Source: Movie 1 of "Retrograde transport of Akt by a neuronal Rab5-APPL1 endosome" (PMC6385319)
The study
The authors use live imaging and automated tracking to characterise the motility of early endosomes carrying the small GTPase Rab5, and of endosomes carrying some of its partner proteins, in axons of cultured mouse hippocampal neurons.

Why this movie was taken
It is part of the basic description of Rab5 endosomes in axons. Primary neurons, 15 days in vitro, express mCherry-Rab5 from a lentivirus. They grow in a microfluidic chamber: cell bodies sit on one side, and axons grow through microgrooves toward BDNF-containing agarose on the other. Single panel, one channel, spinning-disc microscopy with a 100x objective; the display appears inverted, so labelled structures look dark on grey. The paper says cell bodies lie to the left in the kymograph taken from this movie, so leftward should be retrograde and rightward anterograde. The printed clock runs from 0 to 1 min 44.69 s over 250 frames, about 0.42 s apart. Scale bar 10 µm.

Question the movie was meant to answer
How do Rab5-labelled structures in the axon behave over time; do they move, and if so how far, how fast and in which direction?

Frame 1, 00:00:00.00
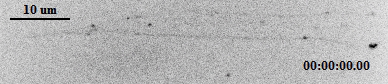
These axons carry Rab5 in two pools: a diffuse one, and a concentrated one on early endosomes. Rab5 is a small GTPase that, when GTP-bound, sits on endosomal membrane and recruits effectors for tethering, fusion and sorting of endocytosed cargo; GDP-bound Rab5 can be extracted into the cytosol by GDI. In axons generally, microtubules point their plus ends toward the tip, so dynein drives retrograde movement toward the cell body and kinesins drive anterograde movement. Some endosomes carrying BDNF-activated TrkB receptors travel back this way, and the BDNF at the axonal side should favour such uptake here, though neither ligand nor receptor is labelled.

At the start, mCherry-Rab5 faintly outlines one long, thin axon for over 50 µm, probably through its cytosolic or plasma-membrane pool. Only a few compact puncta stand out, some along this axon and others beside it, probably in neighbouring axons that are barely visible. These are likely endosomes, widely separated by many micrometres in places. The much stronger, larger body near the distal end could be a cluster, an enlarged endosome or an overexpression aggregate. A single small punctum sits on the axon about 11 µm from it, toward the cell bodies. One frame cannot show motion; the test is which puncta stay anchored and which engage motors, in which direction.

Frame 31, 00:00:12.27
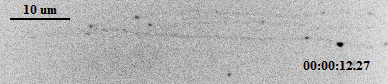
The strongly labelled Rab5 body releases carriers in both directions. Its bulk engages retrograde transport, moving about 5.5 µm toward the cell bodies in 12 s, averaging 0.45 µm/s. It creeps for roughly the first 4 s, then resolves into two carriers. The leader runs ahead at about 0.7 µm/s, opening a gap of about 2 µm by 8 s; the follower then sprints at about 1 µm/s, and the two are one compact body again from about 11 s. Dynein is the likely motor. Rejoining could be Rab5-driven tethering or fusion, but close overlap would look the same.

Meanwhile a thin process extends from the rear of the body at about 5 s and breaks into weak carriers, which move some 2 µm anterogradely toward the edge of the field, probably by kinesin. A weak punctum remains near where the body began. This favours a cluster of several endosomes, or one that sheds tubules, over a single inert aggregate.

Most other puncta barely shift. One in a neighbouring axon steps about 1.5 µm anterogradely and stops at 4 s beside a faint structure already there; another, near the distal edge, steps about 2.5 µm retrogradely at 7–10 s.

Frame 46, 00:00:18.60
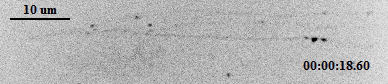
The retrograde cargo separates again into two Rab5 carriers, which weakens the idea that their earlier rejoining was stable fusion; close overlap or a brief tether explains it more simply, although fusion followed by fission would look the same. The joined body first creeps toward the cell bodies at about 0.3 µm/s, then elongates along its path as it accelerates near 16 s. By 17.3 s it has resolved into a larger, strongly labelled leader and a smaller, weaker follower. The leader runs at about 1.1 µm/s, a speed compatible with dynein, while the follower stands still for nearly 1 s, so the gap grows from 1.1 to 2.1 µm. The follower then sprints at about 2 µm/s and begins to close it. Independent motor teams with separate stops and starts explain this better than unequal drag.

The leader, about 4.4 µm further along the same axon, is about 1.3 µm short of a small Rab5 punctum that has stayed put. Nearer the cell bodies, where axons converge, one of three neighbouring puncta leaves its site and runs nearly 5 µm anterogradely by 15 s, at about 1.7 µm/s, while its neighbours stay. Active transport thus runs both ways but involves few carriers at once.

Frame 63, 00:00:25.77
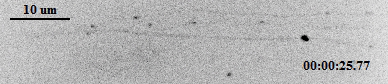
The two retrograde carriers catch up again, then stall where they meet the small stationary Rab5 punctum. The follower closes the gap at roughly 1.5 µm/s as the leader slows, and by 20 s they are one compact body. This body barely advances until about 23 s, then creeps on at 0.2–0.4 µm/s, drawing level with the punctum, which no longer stands apart by 24.5 s. Docking on the punctum, competing motors or an obstacle on the track could cause the stall. Rab5-driven tethering or fusion is plausible, but the earlier re-separation makes simple overlap just as likely.

Meanwhile a weaker Rab5 carrier makes the longest anterograde run so far. It comes into view close to a punctum that stays put, probably on a different branch, and travels about 6.5 µm in 6 s along a neighbouring axon that diverges from the main one. It could be the carrier that ran from the convergence of the axons a few seconds earlier, but it was not visible in between. Its uneven progress, averaging about 1 µm/s, fits kinesin-driven transport. Most other puncta remain in place.

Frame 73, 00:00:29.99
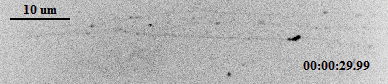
The merged Rab5 cargo leaves its stall and resumes retrograde transport, stretching as it does so. It creeps at about 0.2 µm/s until 27 s, then its front advances at about 0.7 µm/s while its rear follows at roughly half that. It lengthens from about 1.3 to 2.2 µm along the axon, with a thin leading tip. Dynein pulling one end into a tubule could explain this, as could a small carrier leading closely packed endosomes; unlike before, no clear gap opens. No punctum stands out where it stalled, so the stationary one was probably picked up, although dimming is possible.

The anterograde carrier advances another 4 µm but slows from about 1.4 to 0.3 µm/s, perhaps because kinesin is partly disengaging or meeting opposing motors. In another axon, the punctum formed when a carrier stopped beside a faint structure at about 4 s resolves again into two spots about 1 µm apart; one starts back toward the cell bodies. That history makes separation of neighbouring endosomes likelier than fission. Near the distal edge a weak punctum shifts nearly 2 µm retrogradely. Most others remain anchored.

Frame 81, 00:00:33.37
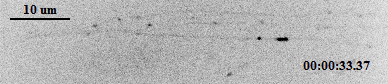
The retrograde Rab5 cargo now separates into at least three carriers. The thin leading tip detaches as a small, weaker carrier and runs toward the cell bodies at about 1.4 µm/s, covering nearly 5 µm. Behind it, two strongly labelled carriers part by 31.3 s, to about 1.3 µm between centres, and merge again from 32.1 s. Together they follow at roughly 0.9 µm/s, ending almost 4 µm behind the leader. A still weaker piece briefly leaves the front of this pair as a fine tip, stands apart at 32.5 s and is overtaken within a frame or two.

Closely packed endosomes and fission of fine tubules could both contribute: the repeated parting of two compact carriers suggests the first, the shedding of thin tips the second. The third carrier may be the once-stationary punctum, mobilised when the cargo reached it, but identity was lost in the overlap. Dynein probably drives them all, with less load or fewer opposing motors favouring the small leader.

In a neighbouring axon, one of the two recently separated spots moves about 1.9 µm retrogradely at 0.6 µm/s while its partner stays put, so only one has effectively engaged motors. Most other puncta remain anchored.

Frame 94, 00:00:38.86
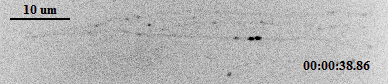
The strongly labelled Rab5 carriers continue retrogradely in alternating runs and pauses, and the rear one now catches up because the front one stops. The front carrier bursts ahead at about 1.7 µm/s, opening a 2.6 µm gap by 34.2 s, then stalls. The rear pauses before sprinting into it by 35.9 s. They advance together at about 1.4 µm/s until 37.2 s, slow, and split to 1.2 µm apart by 38.9 s. Repeated parting again favours independent endosomes, probably dynein-driven, over stable fusion.

While stalled, the front carrier sends a thin process more than 1 µm ahead at 34.6 s. By 35 s the process has become a separate weak spot, which is overtaken by about 36.5 s. This looks like a drawn-out tubule that pinched off, though a small endosome leaving the carrier could blur the same way.

The small leader slows to about 0.25 µm/s, then resumes at 1.1 µm/s while weakening, through Rab5 loss or defocus.

In the neighbouring axon, the spot that had been moving retrogradely reverses near 35 s and returns about 1.8 µm anterogradely at 0.5 µm/s, suggesting that it carries both dynein and kinesin.

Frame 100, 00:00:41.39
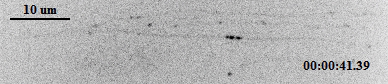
The small, weak Rab5 leader stalls and the strongly labelled carriers close on it, so the three retrograde carriers bunch up again. The leader covers about 0.8 µm by 39.3 s, then slows to roughly 0.25 µm/s. The front strong carrier runs steadily at about 1.2 µm/s, shrinking its distance to the leader from 2.5 to under 1 µm. The rear one lags at 0.4 µm/s until 40.1 s, then sprints at about 2 µm/s, so the gap between the strong pair grows to about 2 µm and closes to about 1.1 µm. While lagging, it stretches along the axon, suggesting further packed endosomes or a tubulating one. Its stretch and sprint probably reflect dynein engaging on a restrained cargo, though motors are unlabelled. The leader's stall argues against its small size alone making it faster.

In neighbouring axons, the reversed spot continues anterogradely by about 0.7 µm. The long-range anterograde carrier, paused since about 31 s, shifts about 1 µm the same way and stops, and a fainter carrier follows about 9 µm behind it at roughly 0.9 µm/s.

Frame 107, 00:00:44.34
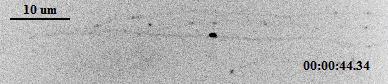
The three retrograde Rab5 carriers bunch into one compact body and then move toward the cell bodies in one of their steadiest runs so far. The front advances only about 0.6 µm in the first 0.8 s while the rear carrier sprints in at roughly 2 µm/s or more, so the row collapses at the weak leader's stall. The body then covers about 2.2 µm at roughly 1.1 µm/s without a visible pause or gap, at about 1.3–1.6 µm long. A faint spot behind it probably follows retrogradely for about 2 µm and then drops back.

The leader's stall thus ends as the others reach it. Tethered endosomes sharing dynein teams could explain this, as could fusion or closely matched independent runs. Earlier mergers also lasted seconds before parting, so this does not establish fusion.

In a neighbouring axon, the carrier that had been moving anterogradely in steps reverses after 42.6 s and shifts about 1 µm retrogradely, while the fainter carrier behind it travels about 2.6 µm anterogradely, so both directions run along one axon. In a separate faint neurite, an isolated punctum that had been still since the start begins to shift anterogradely at about 42 s.

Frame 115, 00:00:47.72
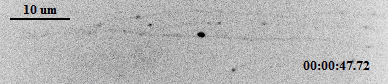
The merged Rab5 cargo stays together but loses speed, travelling about 2 µm toward the cell bodies. It runs at roughly 0.8 µm/s until 45.6 s, then slows progressively to about 0.3 µm/s, and it becomes slightly rounder, with no leading tip, gap or shed fragment. Fewer engaged dyneins, opposing kinesins or crowding ahead could brake it; the rounding suggests that nothing is now stretching it along the track. The three carriers have stayed joined longer than in most earlier mergers, making tethering or fusion somewhat more plausible, but saturated signal could hide separate endosomes.

In a neighbouring axon, a faint carrier travels about 2.8 µm anterogradely at roughly 0.8 µm/s, slowing near the end. A second punctum ahead of it moves about 0.8 µm the same way, so their gap halves. Elsewhere, another punctum also creeps about 0.8 µm anterogradely. A nearby punctum stays fixed, so these are real movements rather than field drift, probably kinesin-driven.

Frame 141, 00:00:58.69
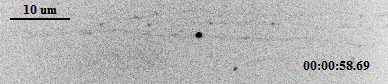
The merged Rab5 cargo has effectively stopped: its earlier slowing becomes a pause of about 11 s, the longest so far. It slips back roughly 0.3 µm by 49.4 s, then jitters by similar amounts and nets only about 0.4 µm retrogradely, with most of that after 55 s. It stays oblong until about 55 s, then rounds up to about 1.1 µm without shedding a visible carrier. Balanced dynein and kinesin, motor detachment or tethering could all hold it here. The prolonged cohesion and rounding make stable tethering or fusion somewhat more plausible, though saturated signal could still conceal packed endosomes.

Traffic continues, so the arrest is local. The spot that reversed near 35 s passes a punctum that stays put and travels about 3 µm further anterogradely at 0.3–0.4 µm/s. The long-range anterograde carrier resumes and covers some 4 µm, and a third carrier, near the distal edge, runs about 3.5 µm the same way. Another punctum, still until about 53 s, smears out and shifts about 1.5 µm. On the main axon itself, the weak punctum left near the bright cargo's starting point begins to creep about 1.3 µm retrogradely. Other puncta remain nearly fixed, which rules out whole-field drift.

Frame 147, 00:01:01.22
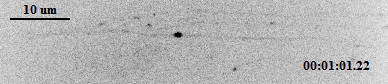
The merged Rab5 cargo breaks out of its 11 s pause and makes its fastest sustained run so far as a single body, travelling about 3.5 µm toward the cell bodies. It barely moves until 59.1 s, reaches about 1 µm/s over the next frame interval, then holds roughly 1.6–2 µm/s. Such an abrupt restart fits release of a tether or opposing motors, letting dynein teams that were probably already attached pull together; fresh dynein recruitment is also possible.

At the start its front advances more than its rear, and the body stretches from about 1.2 to 1.6 µm with a tapered leading end. The rear then catches up and the cargo shortens slightly, as if pulled from the front, although motion during exposure may add length. No carrier separates even at this speed, which further favours tethering or fusion over chance overlap, without proving either.

Most neighbouring puncta stay put. One weak carrier, parked in a neighbouring axon since its own anterograde run, smears and dims near 60.5 s as it starts off anterogradely again.

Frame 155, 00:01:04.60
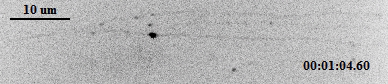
The merged Rab5 cargo keeps running toward the cell bodies, covering another 4.2 µm or so as one body and bringing the distance since its long pause to nearly 8 µm. The speed is uneven: it drops to about 0.9 µm/s until 62.1 s, recovers to roughly 1.5 µm/s until 64.2 s, then eases to about 1.1 µm/s, with no visible pause or reversal. This fits dynein teams staying engaged while drag or the number of pulling motors varies.

The cargo is about 1.6 µm long mid-run and shortens to roughly 1.3 µm near the end, gaining a small bulge on one side. The axon bends just ahead, so the body may be turning with its track; a packed endosome shifting sideways is also possible. Nothing detaches, so stable tethering or fusion remains favoured.

The cargo draws level with a punctum 1.6 µm to the side, which does not respond, consistent with a separate axon. The weak carrier that had just restarted in a neighbouring axon covers about 2 µm anterogradely at 0.6 µm/s. A faint spot nearer the cell bodies probably creeps 0.7 µm anterogradely; most others stay put.

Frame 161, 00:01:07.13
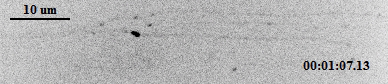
The merged Rab5 cargo keeps engaging retrograde transport, moving a further 2.9 µm or so toward the cell bodies without a visible pause or reversal. Its speed, roughly 0.8–1.4 µm/s, eases toward the end, so dynein teams probably remain attached. It has now covered about 10.5 µm since its long pause.

The body first shortens, losing its side bulge, then lengthens after 66 s to about 1.6 µm and narrows, tilting in the direction in which the axon bends. This supports the idea that it is turning with its track. Its final, slightly two-lobed outline fits either two packed endosomes lining up along the axon or one deformable endosome being drawn out. No gap opens, so the cargo remains cohesive, but fusion is still unproven.

A faint Rab5 spot on the path ahead stays almost in place, so the cargo's front closes to within about 1 µm of it without visible contact. The punctum the cargo leaves behind in the neighbouring axon also stays put. Far behind, on the same axon, a weak Rab5 punctum creeps about 0.8 µm the same way at 0.2–0.4 µm/s, so retrograde motility on this axon is not confined to the bright cargo.

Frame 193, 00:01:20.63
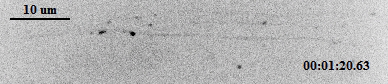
The merged Rab5 cargo comes apart after about 31 s as one body, so my earlier leaning toward stable fusion now looks wrong unless fission followed. It first slows to about 0.2 µm/s, covering 1 µm retrogradely by 71.8 s, then stretches; by 73.9 s it has become two lobes about 1 µm apart. The front lobe leaves toward the cell bodies at 0.8–0.9 µm/s, while the rear one slips roughly 1.3 µm anterogradely by 76 s before returning about 1 µm and stopping.

These opposite movements suggest a tug-of-war; on purified vesicles carrying both motors, elongation often precedes reversal (PMC10662051). Elastic recoil fits less well: in tethered axonal endosomes it lasts about 0.15 s (PMC4674899), whereas this slip takes over 3 s. The leader ends about 5.5 µm ahead, elongated and weaker, and nearly stops; it may be a thinning tubule, losing Rab5 or defocusing. It passed the faint spot on the path without taking it along.

Far behind on the same axon, the weak punctum creeps retrogradely to about 6 µm from where it began, then pauses. In a neighbouring axon, a parked carrier moves about 3 µm anterogradely from 72 s and meets a stationary punctum by 80 s.

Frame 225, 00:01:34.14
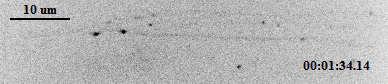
Both parted Rab5 carriers pause for 5–7 s, then resume slow retrograde movement separately. The rear one restarts after 85 s at about 0.2 µm/s, nearly 0.3 µm/s at its fastest, and covers about 1.5 µm; the front one waits until about 88 s and nets about 1 µm, unevenly. They stay 4–5 µm apart, so dynein probably drives each independently, with weak motor engagement or opposing kinesins limiting speed. The leader compacts and then regains length and signal, so its earlier weakening was more likely defocus than lasting Rab5 loss.

The weak punctum left behind near the bright cargo's starting point, which had been creeping retrogradely since about 46 s, now breaks into a run. It covers nearly 5 µm at 81–85 s, averaging about 1.1 µm/s, and stalls about 11 µm from where it began. It stops within about 0.5 µm of where the first stationary punctum had sat, so long dynein-type runs are not unique to the bright cargo.

In a neighbouring axon, the punctum that a carrier had just reached stretches by 89.5 s and a faint spot moves off about 2.5 µm anterogradely while the parent stays, which suggests separation of adjacent endosomes more than fission. Most other puncta remain anchored.

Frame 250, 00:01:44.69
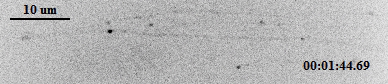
The leading Rab5 carrier re-engages fast retrograde transport and leaves its former partner behind. It covers about 11.6 µm toward the cell bodies in bursts: 0.5 µm/s at first, 1.2 µm/s until 97.5 s, a slowdown to about 0.4 µm/s, then up to roughly 2.5 µm/s after 101 s. This fits dynein probably gaining and losing effective pull against opposing motors or obstacles. Its signal fades, partly recovers at 103 s, then spreads and fades again, which favours defocus over steady Rab5 loss. At about 95 s it runs over a weak punctum on the axon that is no longer visible afterwards, probably a pickup like the one suspected at about 30 s.

The rear carrier starts at about 0.7 µm/s but slows and stops by about 101 s after 2.2 µm, staying compact and strong. The gap grows from 4.6 to 14 µm, so the two now clearly behave as independent endosomes, and high Rab5 signal does not ensure motility.

In a neighbouring axon, the spot that had reversed near 35 s, parked since about 57 s, runs again from 99 s and covers over 3 µm anterogradely while its neighbours stay put. Runs of all these carriers are separated by long pauses, and at any moment most puncta are still.

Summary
Rab5 marks early endosomes, which sort endocytosed cargo. In these axons most Rab5 puncta were still at any moment, but at least eight carriers moved more than 3 µm, in runs separated by long pauses. From the start, a strongly labelled cargo moved toward the cell bodies while shedding weak carriers anterogradely and leaving a weak punctum behind. It repeatedly resolved into carriers that separated and rejoined, stalled beside a stationary punctum at about 20–27 s and split into at least three carriers by 33 s. These regrouped near 42 s and travelled as one body for about 31 s, including an 11 s pause and a restart at up to 2 µm/s (59–61 s). They parted at about 73–74 s, so the cohesion was not permanent fusion, though fusion followed by fission remains possible. The leader finished about 58 µm from the start and the rear carrier about 44 µm, 14 µm apart. Dynein probably drove these runs and kinesin the weaker anterograde ones, with tethering, opposing motors or obstacles causing the pauses, but motors and tracks are unlabelled.

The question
The movie answers this clearly for one bright cargo and partly for the population. The bright cargo moved retrogradely: 0, 29.99, 44.34 and 64.60 s show its advance, and 104.69 s its two separated carriers. Net speeds were about 0.4–0.6 µm/s including pauses, with runs mostly 0.7–2 µm/s and bursts near 2.5 µm/s. The weak punctum it left behind later moved about 11 µm retrogradely (46–86 s). Weaker carriers moved anterogradely in neighbouring axons, the longest run about 11 µm at 19–31 s; these paused and resumed, and one spot reversed near 35 s. The punctum beside the axon at 64.60 s hardly shifted throughout. One field, few movers and faint, defocusing puncta cannot give population fractions, directional bias or a role for BDNF.

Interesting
1. Rab5 carriers repeatedly join, part and send out thin tips that break off, and the front and rear lobes moved oppositely at 73–76 s. Reversible tethering with a motor tug-of-war could explain this; elastic recoil, about 0.15 s in tethered axonal endosomes (PMC4674899), fits the slower rear slip less well. The separations are certain; the mechanism is not. Super-resolution imaging, content-mixing assays and acute tether or dynein inhibition would test it.

2. Two weak puncta on the main axon are gone once the bright cargo or its leader has passed (about 30 and 95 s), suggesting pickup, yet another near the bend survives the passage. The weak punctum left at the start later stops within about 0.5 µm of the first pickup site (85 s). That site could be a recurrent stopping place, such as a presynapse. Confidence is low: few events, and dimming could mimic pickup. Synaptic and microtubule markers with longer imaging would test this.

3. The isolated lower punctum is still until about 42 s, then moves about 2 µm net along a faint neurite, to the anterograde side, in slow bouts of 0.1–0.2 µm/s with partial returns. The displacement is certain and is not field drift. Slow or contested transport, or movement of its neurite, could explain it; a membrane marker and microtubule or actin inhibitors could distinguish them.

